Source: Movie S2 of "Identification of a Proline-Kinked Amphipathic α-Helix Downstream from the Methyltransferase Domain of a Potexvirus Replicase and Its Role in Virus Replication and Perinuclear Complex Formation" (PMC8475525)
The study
The authors ask how the viral replicase associates with host cell membranes. They express the replicase, or pieces of it, in Nicotiana benthamiana leaves, and use membrane fractionation, structural analysis, mutants and confocal microscopy.

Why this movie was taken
It is part of the description of where the replicase's methyltransferase (MET) domain, amino acids 1 to 404, sits in living leaf cells. No virus is present: the unmutated full-length MET domain fused to the fluorescent protein sGFP is expressed together with ER-mCherry, a marker of the endoplasmic reticulum (ER), by infiltrating leaves with Agrobacterium. Filming is 24 hours after infiltration, by time-lapse confocal laser scanning microscopy. Red is ER-mCherry; the sGFP channel is presumably shown in green, so that overlap with red looks yellow (the legend does not state the colours). Single panel. The printed clock runs from 0 to about 56 s. Scale bar 20 µm.

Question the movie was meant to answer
Where is the MET-sGFP signal relative to the ER, and how does it behave over time?

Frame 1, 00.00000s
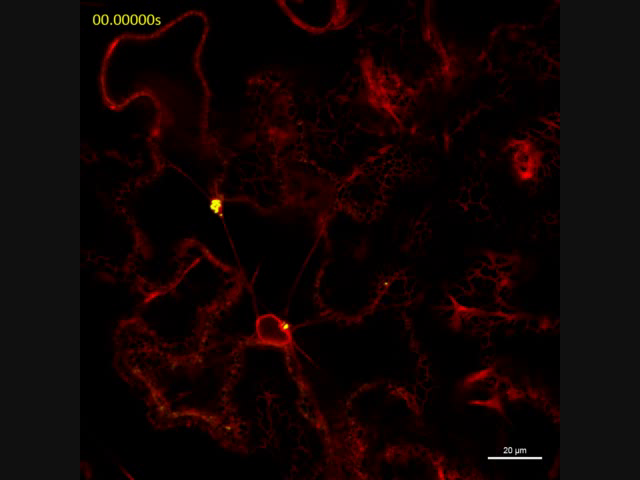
These are leaf epidermal cells, each mostly filled by a vacuole that presses the cytoplasm into a thin rim. Within that rim the ER forms a polygonal network of tubules and sheets, continuous with the nuclear envelope and running through cytoplasmic strands that cross the vacuole. In plant cells generally, actin and myosin XI keep this network remodelling and drive streaming along the strands. Potexviruses are known to replicate on ER-derived membranes, so the experiment asks whether the MET domain can reach the ER without the rest of the replicase or any virus, and whether it stays put or moves.

ER-mCherry outlines an intact cortical mesh, a nuclear envelope about 12 µm across and thin strands radiating from it, one of which forks just short of the nucleus, so the ER is not grossly disrupted. MET-sGFP is very unevenly distributed: it is packed into a lumpy cluster about 5 µm across where ER strands meet, a smaller body against the nuclear envelope, and sparse puncta on the cortical ER. A much weaker, continuous sGFP-channel signal follows the cytoplasmic rim around and below the nucleus; it is probably MET spread thinly along ER, though autofluorescence is possible. Brighter ER farther away has none, perhaps because those cells express little MET. The cluster probably consists of several smaller bodies gathered together. Its signal coincides with ER-mCherry, which fits ER association, although at this resolution close apposition would look similar. A single frame cannot show whether the bodies travel.

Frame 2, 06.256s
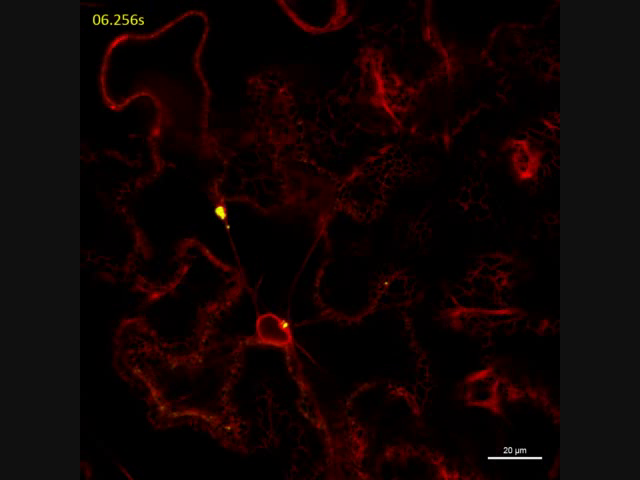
The MET bodies are mobile, and they travel along the ER-containing strand toward the nucleus. The large cluster has advanced about 3 µm in 6 s (roughly 0.5 µm/s), changing from a lumpy cluster to a compact body tapered toward the strand. The small punctum beside it, if it is the same one, has covered about 5 µm (0.8 µm/s) and now leads by a wider gap, so the two are not rigidly coupled. Such speeds are compatible with myosin XI-driven transport on actin, probably carrying ER and bodies together. The strand on the cluster's far side is no longer visible; it may have retracted or left the focal plane, so altered strand tension could also have contributed.

Motion is selective: the nuclear-envelope body and a cortical punctum barely shift, as if tethered or outside active flow. Elsewhere, ER strands and sheets rearrange, showing that the membrane remains dynamic. MET-sGFP stays on ER-mCherry-labelled paths throughout, strengthening the case for association without proving membrane insertion.

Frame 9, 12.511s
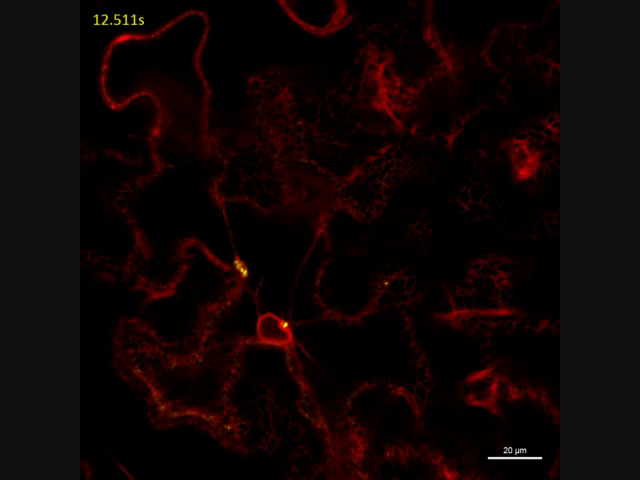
The MET cluster has been carried rapidly along the strand toward the nucleus: about 22 µm in 6.3 s, averaging roughly 3.5 µm/s, or some seven times faster than before. It now sits where the strand meets cytoplasm extending from the nucleus. In onion epidermis, the fastest streaming particles average about 2.5 µm/s and depend on actin and myosin XI (PMC2504477), so the cluster has probably entered a fast actin-bundle track; diffusion could not move so large a body this far. The ER strand it has travelled along remains extended behind it to its starting point, so the cluster moved along a standing track rather than being reeled in by a shortening strand. The other strand, which ran from the starting point away from the nucleus, has not come back; only a short stub remains at its peripheral end, so retraction or breakage there stays possible.

The cluster is now dimmer, drawn out to about 8 µm and resolved into several spots, supporting an assembly of smaller, deformable bodies, although movement during scanning or a focal shift may contribute. The leading punctum is no longer distinct; it may have joined the group or left focus. The nuclear-envelope body and cortical punctum still hold position, so transport remains local.

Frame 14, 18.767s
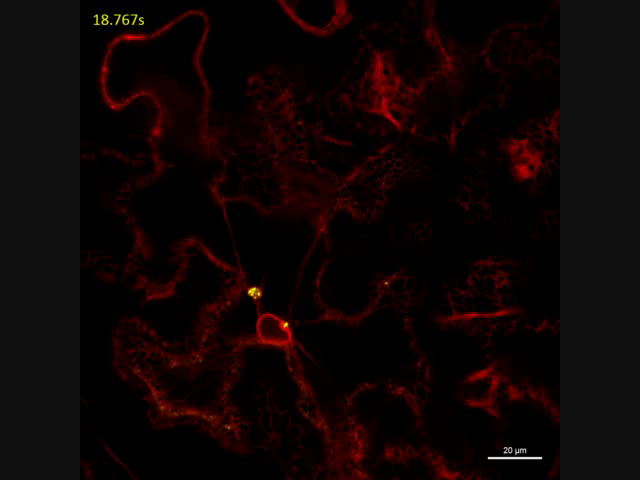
The MET cluster keeps travelling toward the nucleus, but more slowly and as a tighter group. It has passed the junction with the surrounding cytoplasm and reached the fork where a second, thin ER strand branches off just short of the nuclear envelope, covering about 10 µm in 6.3 s (1.6 µm/s, under half the previous average). One short ER strand leads on from the fork to the nucleus, and the spur of the other still projects beyond the cluster. It probably slowed where actin tracks meet at the fork, though crossing the earlier junction, crowding or weaker myosin pull would look the same.

The cluster has gone from an 8 µm file to a rounded group about 5 µm across, still made of several distinct bright bodies. None is visibly left behind, so the bodies stay together while rearranging, perhaps held by shared ER membrane or MET self-association; scan distortion may have exaggerated the earlier stretch.

The nuclear-envelope body and cortical punctum remain in place, so this is not whole-cell drift. Elsewhere, a short, straight ER element has become distinct over the cortical mesh, through remodelling or entry into focus, without detectable MET-sGFP.

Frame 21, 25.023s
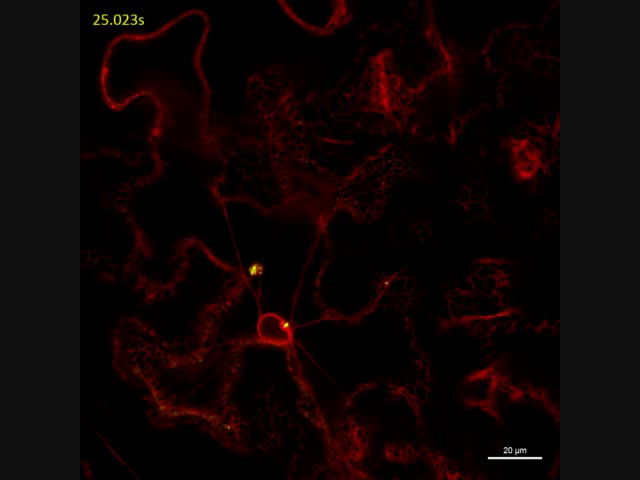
The MET cluster has reversed direction. After approaching the nucleus, it now lies about 8 µm farther from it (at least 1.3 µm/s), so the earlier run was not committed delivery to the nuclear envelope. It has left its incoming route: that strand now runs past it to the nucleus, while the cluster sits at the visible end of the second ER strand, the spur that has branched from the fork since the start. The cluster therefore most simply turned onto an existing branch, with myosin XI on a differently oriented actin bundle probably taking over at the fork, which fits the preceding slowdown. Swinging of the strand could also have carried it part of the way.

The cluster stays about 5 µm across, but its spots have rearranged and one side is weaker in MET-sGFP, through rotation or a focal shift. ER-mCherry still accompanies it, suggesting that bodies and ER membrane move together.

The nuclear-envelope body and cortical punctum remain fixed. ER sheets elsewhere reshape, and strands around the nucleus become more distinct.

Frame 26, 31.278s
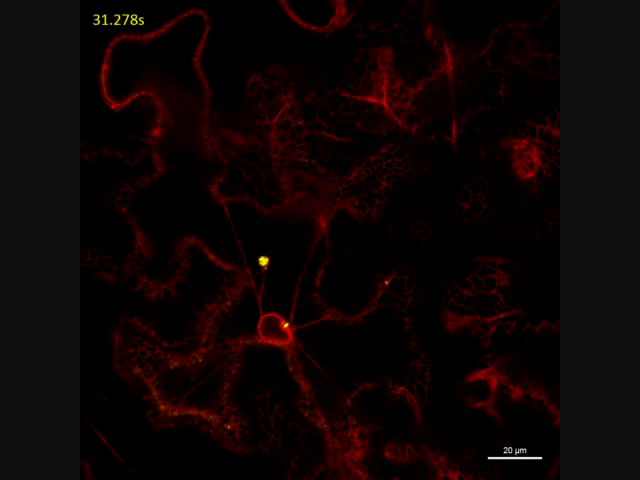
The MET cluster keeps moving away from the nucleus, but slowly: about 4 µm in 6.3 s (0.7 µm/s), part of it sideways, away from the old incoming route. Its ER strand is now traceable from the cluster's base to the fork with that route just short of the nucleus. This branch was visible for about as great a length, roughly 10 µm, before the cluster reached it, so travel along an existing branch needs no growth of the strand. The strands are also swaying: the branch has changed its angle, and the incoming strand has shifted sideways by about 2 µm. That probably carried the cluster part of the way. No ER is visible beyond the cluster; it may sit at a strand tip, or the strand may continue out of focus.

The bodies have packed into a brighter, more even group about 4 µm across, with a small spot at its base, through tighter gathering or better focus.

In the distant cortex, a thick ER bundle has gained a third arm about 15 µm long, and a long straight strand is coming into view nearby, probably ER drawn along actin bundles, although focus could contribute. Neither carries detectable MET-sGFP, so ER remodelling does not require MET bodies, although this ER may belong to a cell expressing little MET. The nuclear-envelope body and cortical punctum remain fixed.

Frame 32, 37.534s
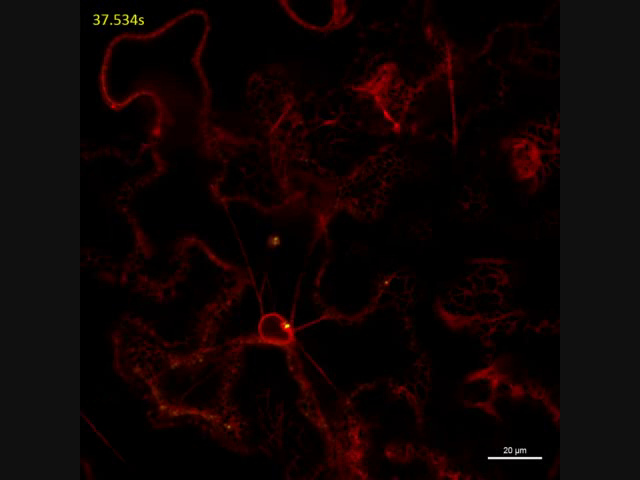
The MET cluster keeps travelling away from the nucleus and has sped up again, covering about 8 µm in 6.3 s (1.3 µm/s, against 0.7 before). Start-stop movement like this suits intermittent myosin XI pulling on actin better than steady drift.

The cluster is also leaving the focal plane: its MET-sGFP signal has dropped sharply, leaving a couple of weak spots in a haze. Bleaching or disassembly is unlikely to explain this, since the nuclear-envelope body and the puncta in the rim below the nucleus keep their brightness, and no fragments appear nearby. The cortical punctum stays in place but is about a third dimmer, probably through a small local change of depth. ER-mCherry persists in the cluster, but its strand is now only a stub near the nucleus, with a gap of roughly 10 µm. The neighbouring strand has faded partway along too, so the link has probably risen or sunk out of focus, although a break cannot be excluded.

In the distant cortex, the three-armed ER element has been remodelled: one arm has shortened, a broad sheet has formed, and another arm ends in a dense knot. It still lacks detectable MET-sGFP.

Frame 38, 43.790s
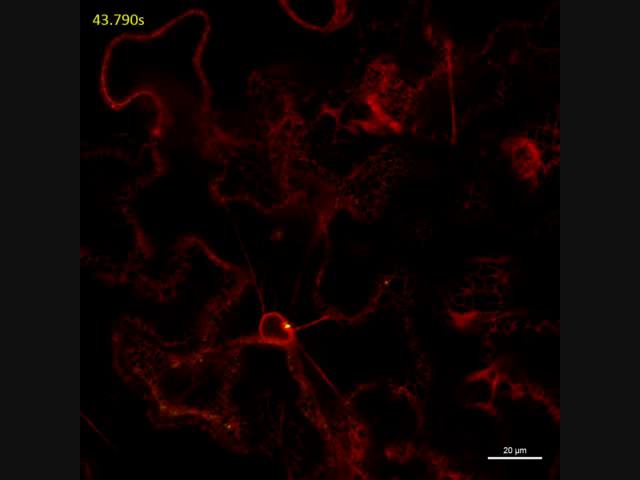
The MET cluster is moving mainly out of the focal plane. It shifts only about 2.5 µm in-plane, still away from the nucleus, so 0.4 µm/s is a minimum speed and need not mean that transport has stalled. MET-sGFP has almost vanished from it, leaving a faint patch of ER-mCherry. Both markers fade, though unequally: ER-mCherry falls by about half and MET-sGFP by more than four fifths, so out-of-focus ER may linger in the patch. The neighbouring strands fade as well: the cluster's strand is barely traceable and the one beside it has largely disappeared. This supports a shift in depth of cluster and strands, but the unequal fading means some loss of MET-sGFP cannot yet be excluded, and strand breakage remains possible.

The nuclear-envelope body and the rim puncta hold their brightness and place, and the already dimmer cortical punctum fades no further, which argues against bleaching or a whole-field focus change. On the nucleus's other side, an ER strand can now be followed almost to the cortical ER.

In the distant cortex, the knotted ER arm has broadened into a thick band with a sheet at its base, a branched ER patch has appeared beside it, and a nearby straight ER bundle has given way to mesh. Actin-myosin flow probably drives this, again without detectable MET-sGFP.

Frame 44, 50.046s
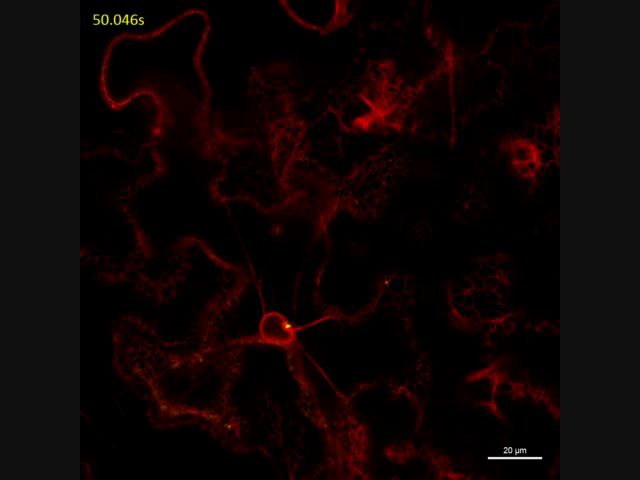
The MET cluster is still drifting away from the nucleus, almost entirely out of focus: a faint ER-mCherry patch has moved about 2 µm in-plane (at least 0.3 µm/s), with no clear MET-sGFP signal. One of the faded ER strands between the nucleus and the opposite cytoplasm has become easier to trace. That fits strands moving in depth and argues against breakage of that strand, though the cluster's own link to the nucleus remains unresolved.

The ER in the distant cortex is switching between sheets and tubules within seconds. The thick band has become a star-shaped sheet with several arms, and the branched patch beside it has thinned to fine tubules. Elsewhere a dense sheet has given way to polygonal mesh, and another has opened into a ring. Actin-myosin pulling, together with tubule fusion, probably drives this, with some contribution from depth changes.

The nuclear-envelope body and the cortical punctum have stayed in place while nearby ER remodels, which fits local anchoring, although the anchor itself is not visible.

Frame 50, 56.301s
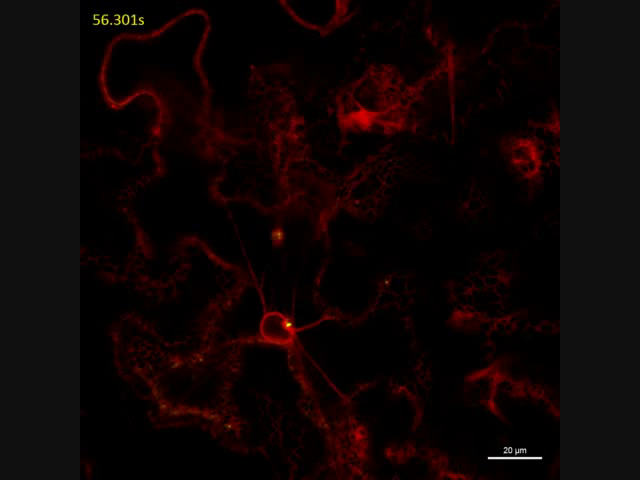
The MET cluster has returned toward the focal plane, with MET-sGFP reappearing as a few spots in a body about 4 µm across that still carries ER-mCherry. The rise within 6 s to about the level of 37.5 s argues strongly that movement in depth caused the fading after that time. Because the signal is still only about a fifth of its 31 s value, some earlier loss cannot be excluded. The cluster has also shifted about 2 µm back toward the nucleus (at least 0.3 µm/s), so its outward travel was not one-way. A faint ER trace now leads from it toward the opposite cytoplasm, making a strand crossing the vacuole more likely than a free strand tip. Actin-myosin flow and strand swaying could both contribute.

In the distant cortex, the star-shaped ER sheet has broadened, one of its arms now bordering a newly opened loop, while another sheet has appeared at the edge of a tubular mesh. Neither has detectable MET-sGFP.

Over the whole minute the nucleus has drifted by only about 1.3 µm, and the nuclear-envelope body has moved about 1 µm with it, as expected if it is attached there. The cortical punctum has stayed essentially in place. MET therefore forms both mobile and held bodies associated with ER, without virus or the rest of the replicase.

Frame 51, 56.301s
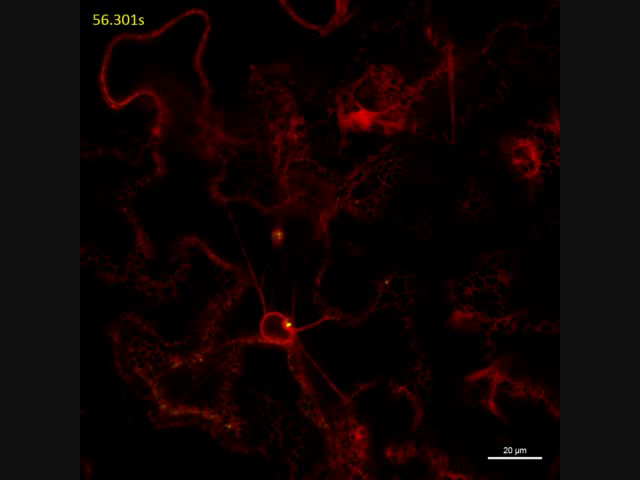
No biological time has passed: the clock still reads 56.301 s and the cell is unchanged, so this is the last time point held. The stillness of the MET bodies and ER here says nothing about transport stopping.

This last state shows MET-sGFP in three bright settings: the mobile cluster, again partly in focus between the nucleus and the opposite cytoplasm; the body held at the nuclear envelope; and small puncta on cortical ER, including several in the cytoplasm beside the nucleus. Around those last puncta a weak, continuous sGFP-channel signal still follows the rim, while much of the network, including its brightest ER sheets, has none detectable. All the bright bodies lie on or against ER-mCherry-labelled membrane. The MET domain therefore appears to concentrate at discrete ER-associated sites, perhaps above a thin pool spread along nearby ER, probably through self-association or preference for particular membrane regions. The movie cannot distinguish these, nor show whether MET binds the membrane directly, and actin-myosin transport remains an inference because neither was labelled or inhibited.

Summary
In these *N. benthamiana* epidermal cells, the ER forms a cortical network joined to the nuclear envelope by strands crossing the vacuole. MET-sGFP gathers into discrete bodies on or against this ER, with a much weaker continuous signal along the rim near the nucleus, and the bodies behave differently. A cluster about 5 µm across crept along a strand (0–6 s), then ran about 22 µm toward the nucleus (6–12.5 s, averaging 3.5 µm/s). It slowed at a fork just short of the nucleus by 18.8 s and by 25 s had reversed onto the fork's other branch, which was already there at the start. By 50 s it lay some 25 µm from its turning point, having dimmed out of focus from 37 s; it partly returned at 56 s. A body at the nuclear envelope and a cortical punctum stayed nearly fixed. Meanwhile ER sheets and tubules interconverted within seconds. Actin-myosin streaming probably drives both cluster travel and ER remodelling, as in other plant cells, with strand swaying contributing to the cluster's later path; neither actin nor myosin was labelled or inhibited here.

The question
Partly answered. MET-sGFP lies on or against ER-mCherry-labelled membrane mainly as bodies and puncta, not as an even ER coat (0 s and throughout). Its behaviour is mixed. The cluster travels along an ER strand (0–18.8 s), reverses (25–31 s) and leaves and re-enters focus (37–56 s), with ER-mCherry accompanying it. The nuclear-envelope body and cortical punctum stay in place in all frames. Association and mobility are therefore clear for this cell, but such mobility is not typical: the authors' legend calls it rare, and in their companion movie a cluster about 4 µm across beside the nucleus shifts only about 2 µm in 56 s, mostly with the nucleus. One optical plane at this resolution cannot separate membrane insertion from close apposition, and without an sGFP-only control these movies cannot show that MET causes the pattern. Later work from this field describes MET as forming small puncta and a large perinuclear complex closely associated with ER (PMC10345747).

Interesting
1. The cluster's bodies rearrange but travel together (12.5–31 s). MET self-association or shared ER membrane could hold them. Cohesion is fairly certain, the cause is not. Test with photobleaching of single bodies, self-interaction mutants and electron tomography.

2. The held nuclear-envelope body sits where ER strands meet the nucleus and drifts about 1 µm with it, and the companion movie's larger cluster is also held beside a nucleus, so strand bases may be anchoring sites. Position is clear, but anchoring is a guess from two cells. Test with many cells, actin markers, and latrunculin B or dominant-negative myosin XI, which should stop the mobile cluster but may spare the held bodies.

3. An ER strand from the nucleus, opposite the cluster's side, lengthens visibly from about 11 to 27 µm and appears to meet cortical ER by 50 s. It may be a growing or newly connected strand; confidence is low, because a depth shift would look similar. Test with fast z-stacks plus an actin marker, with and without MET.

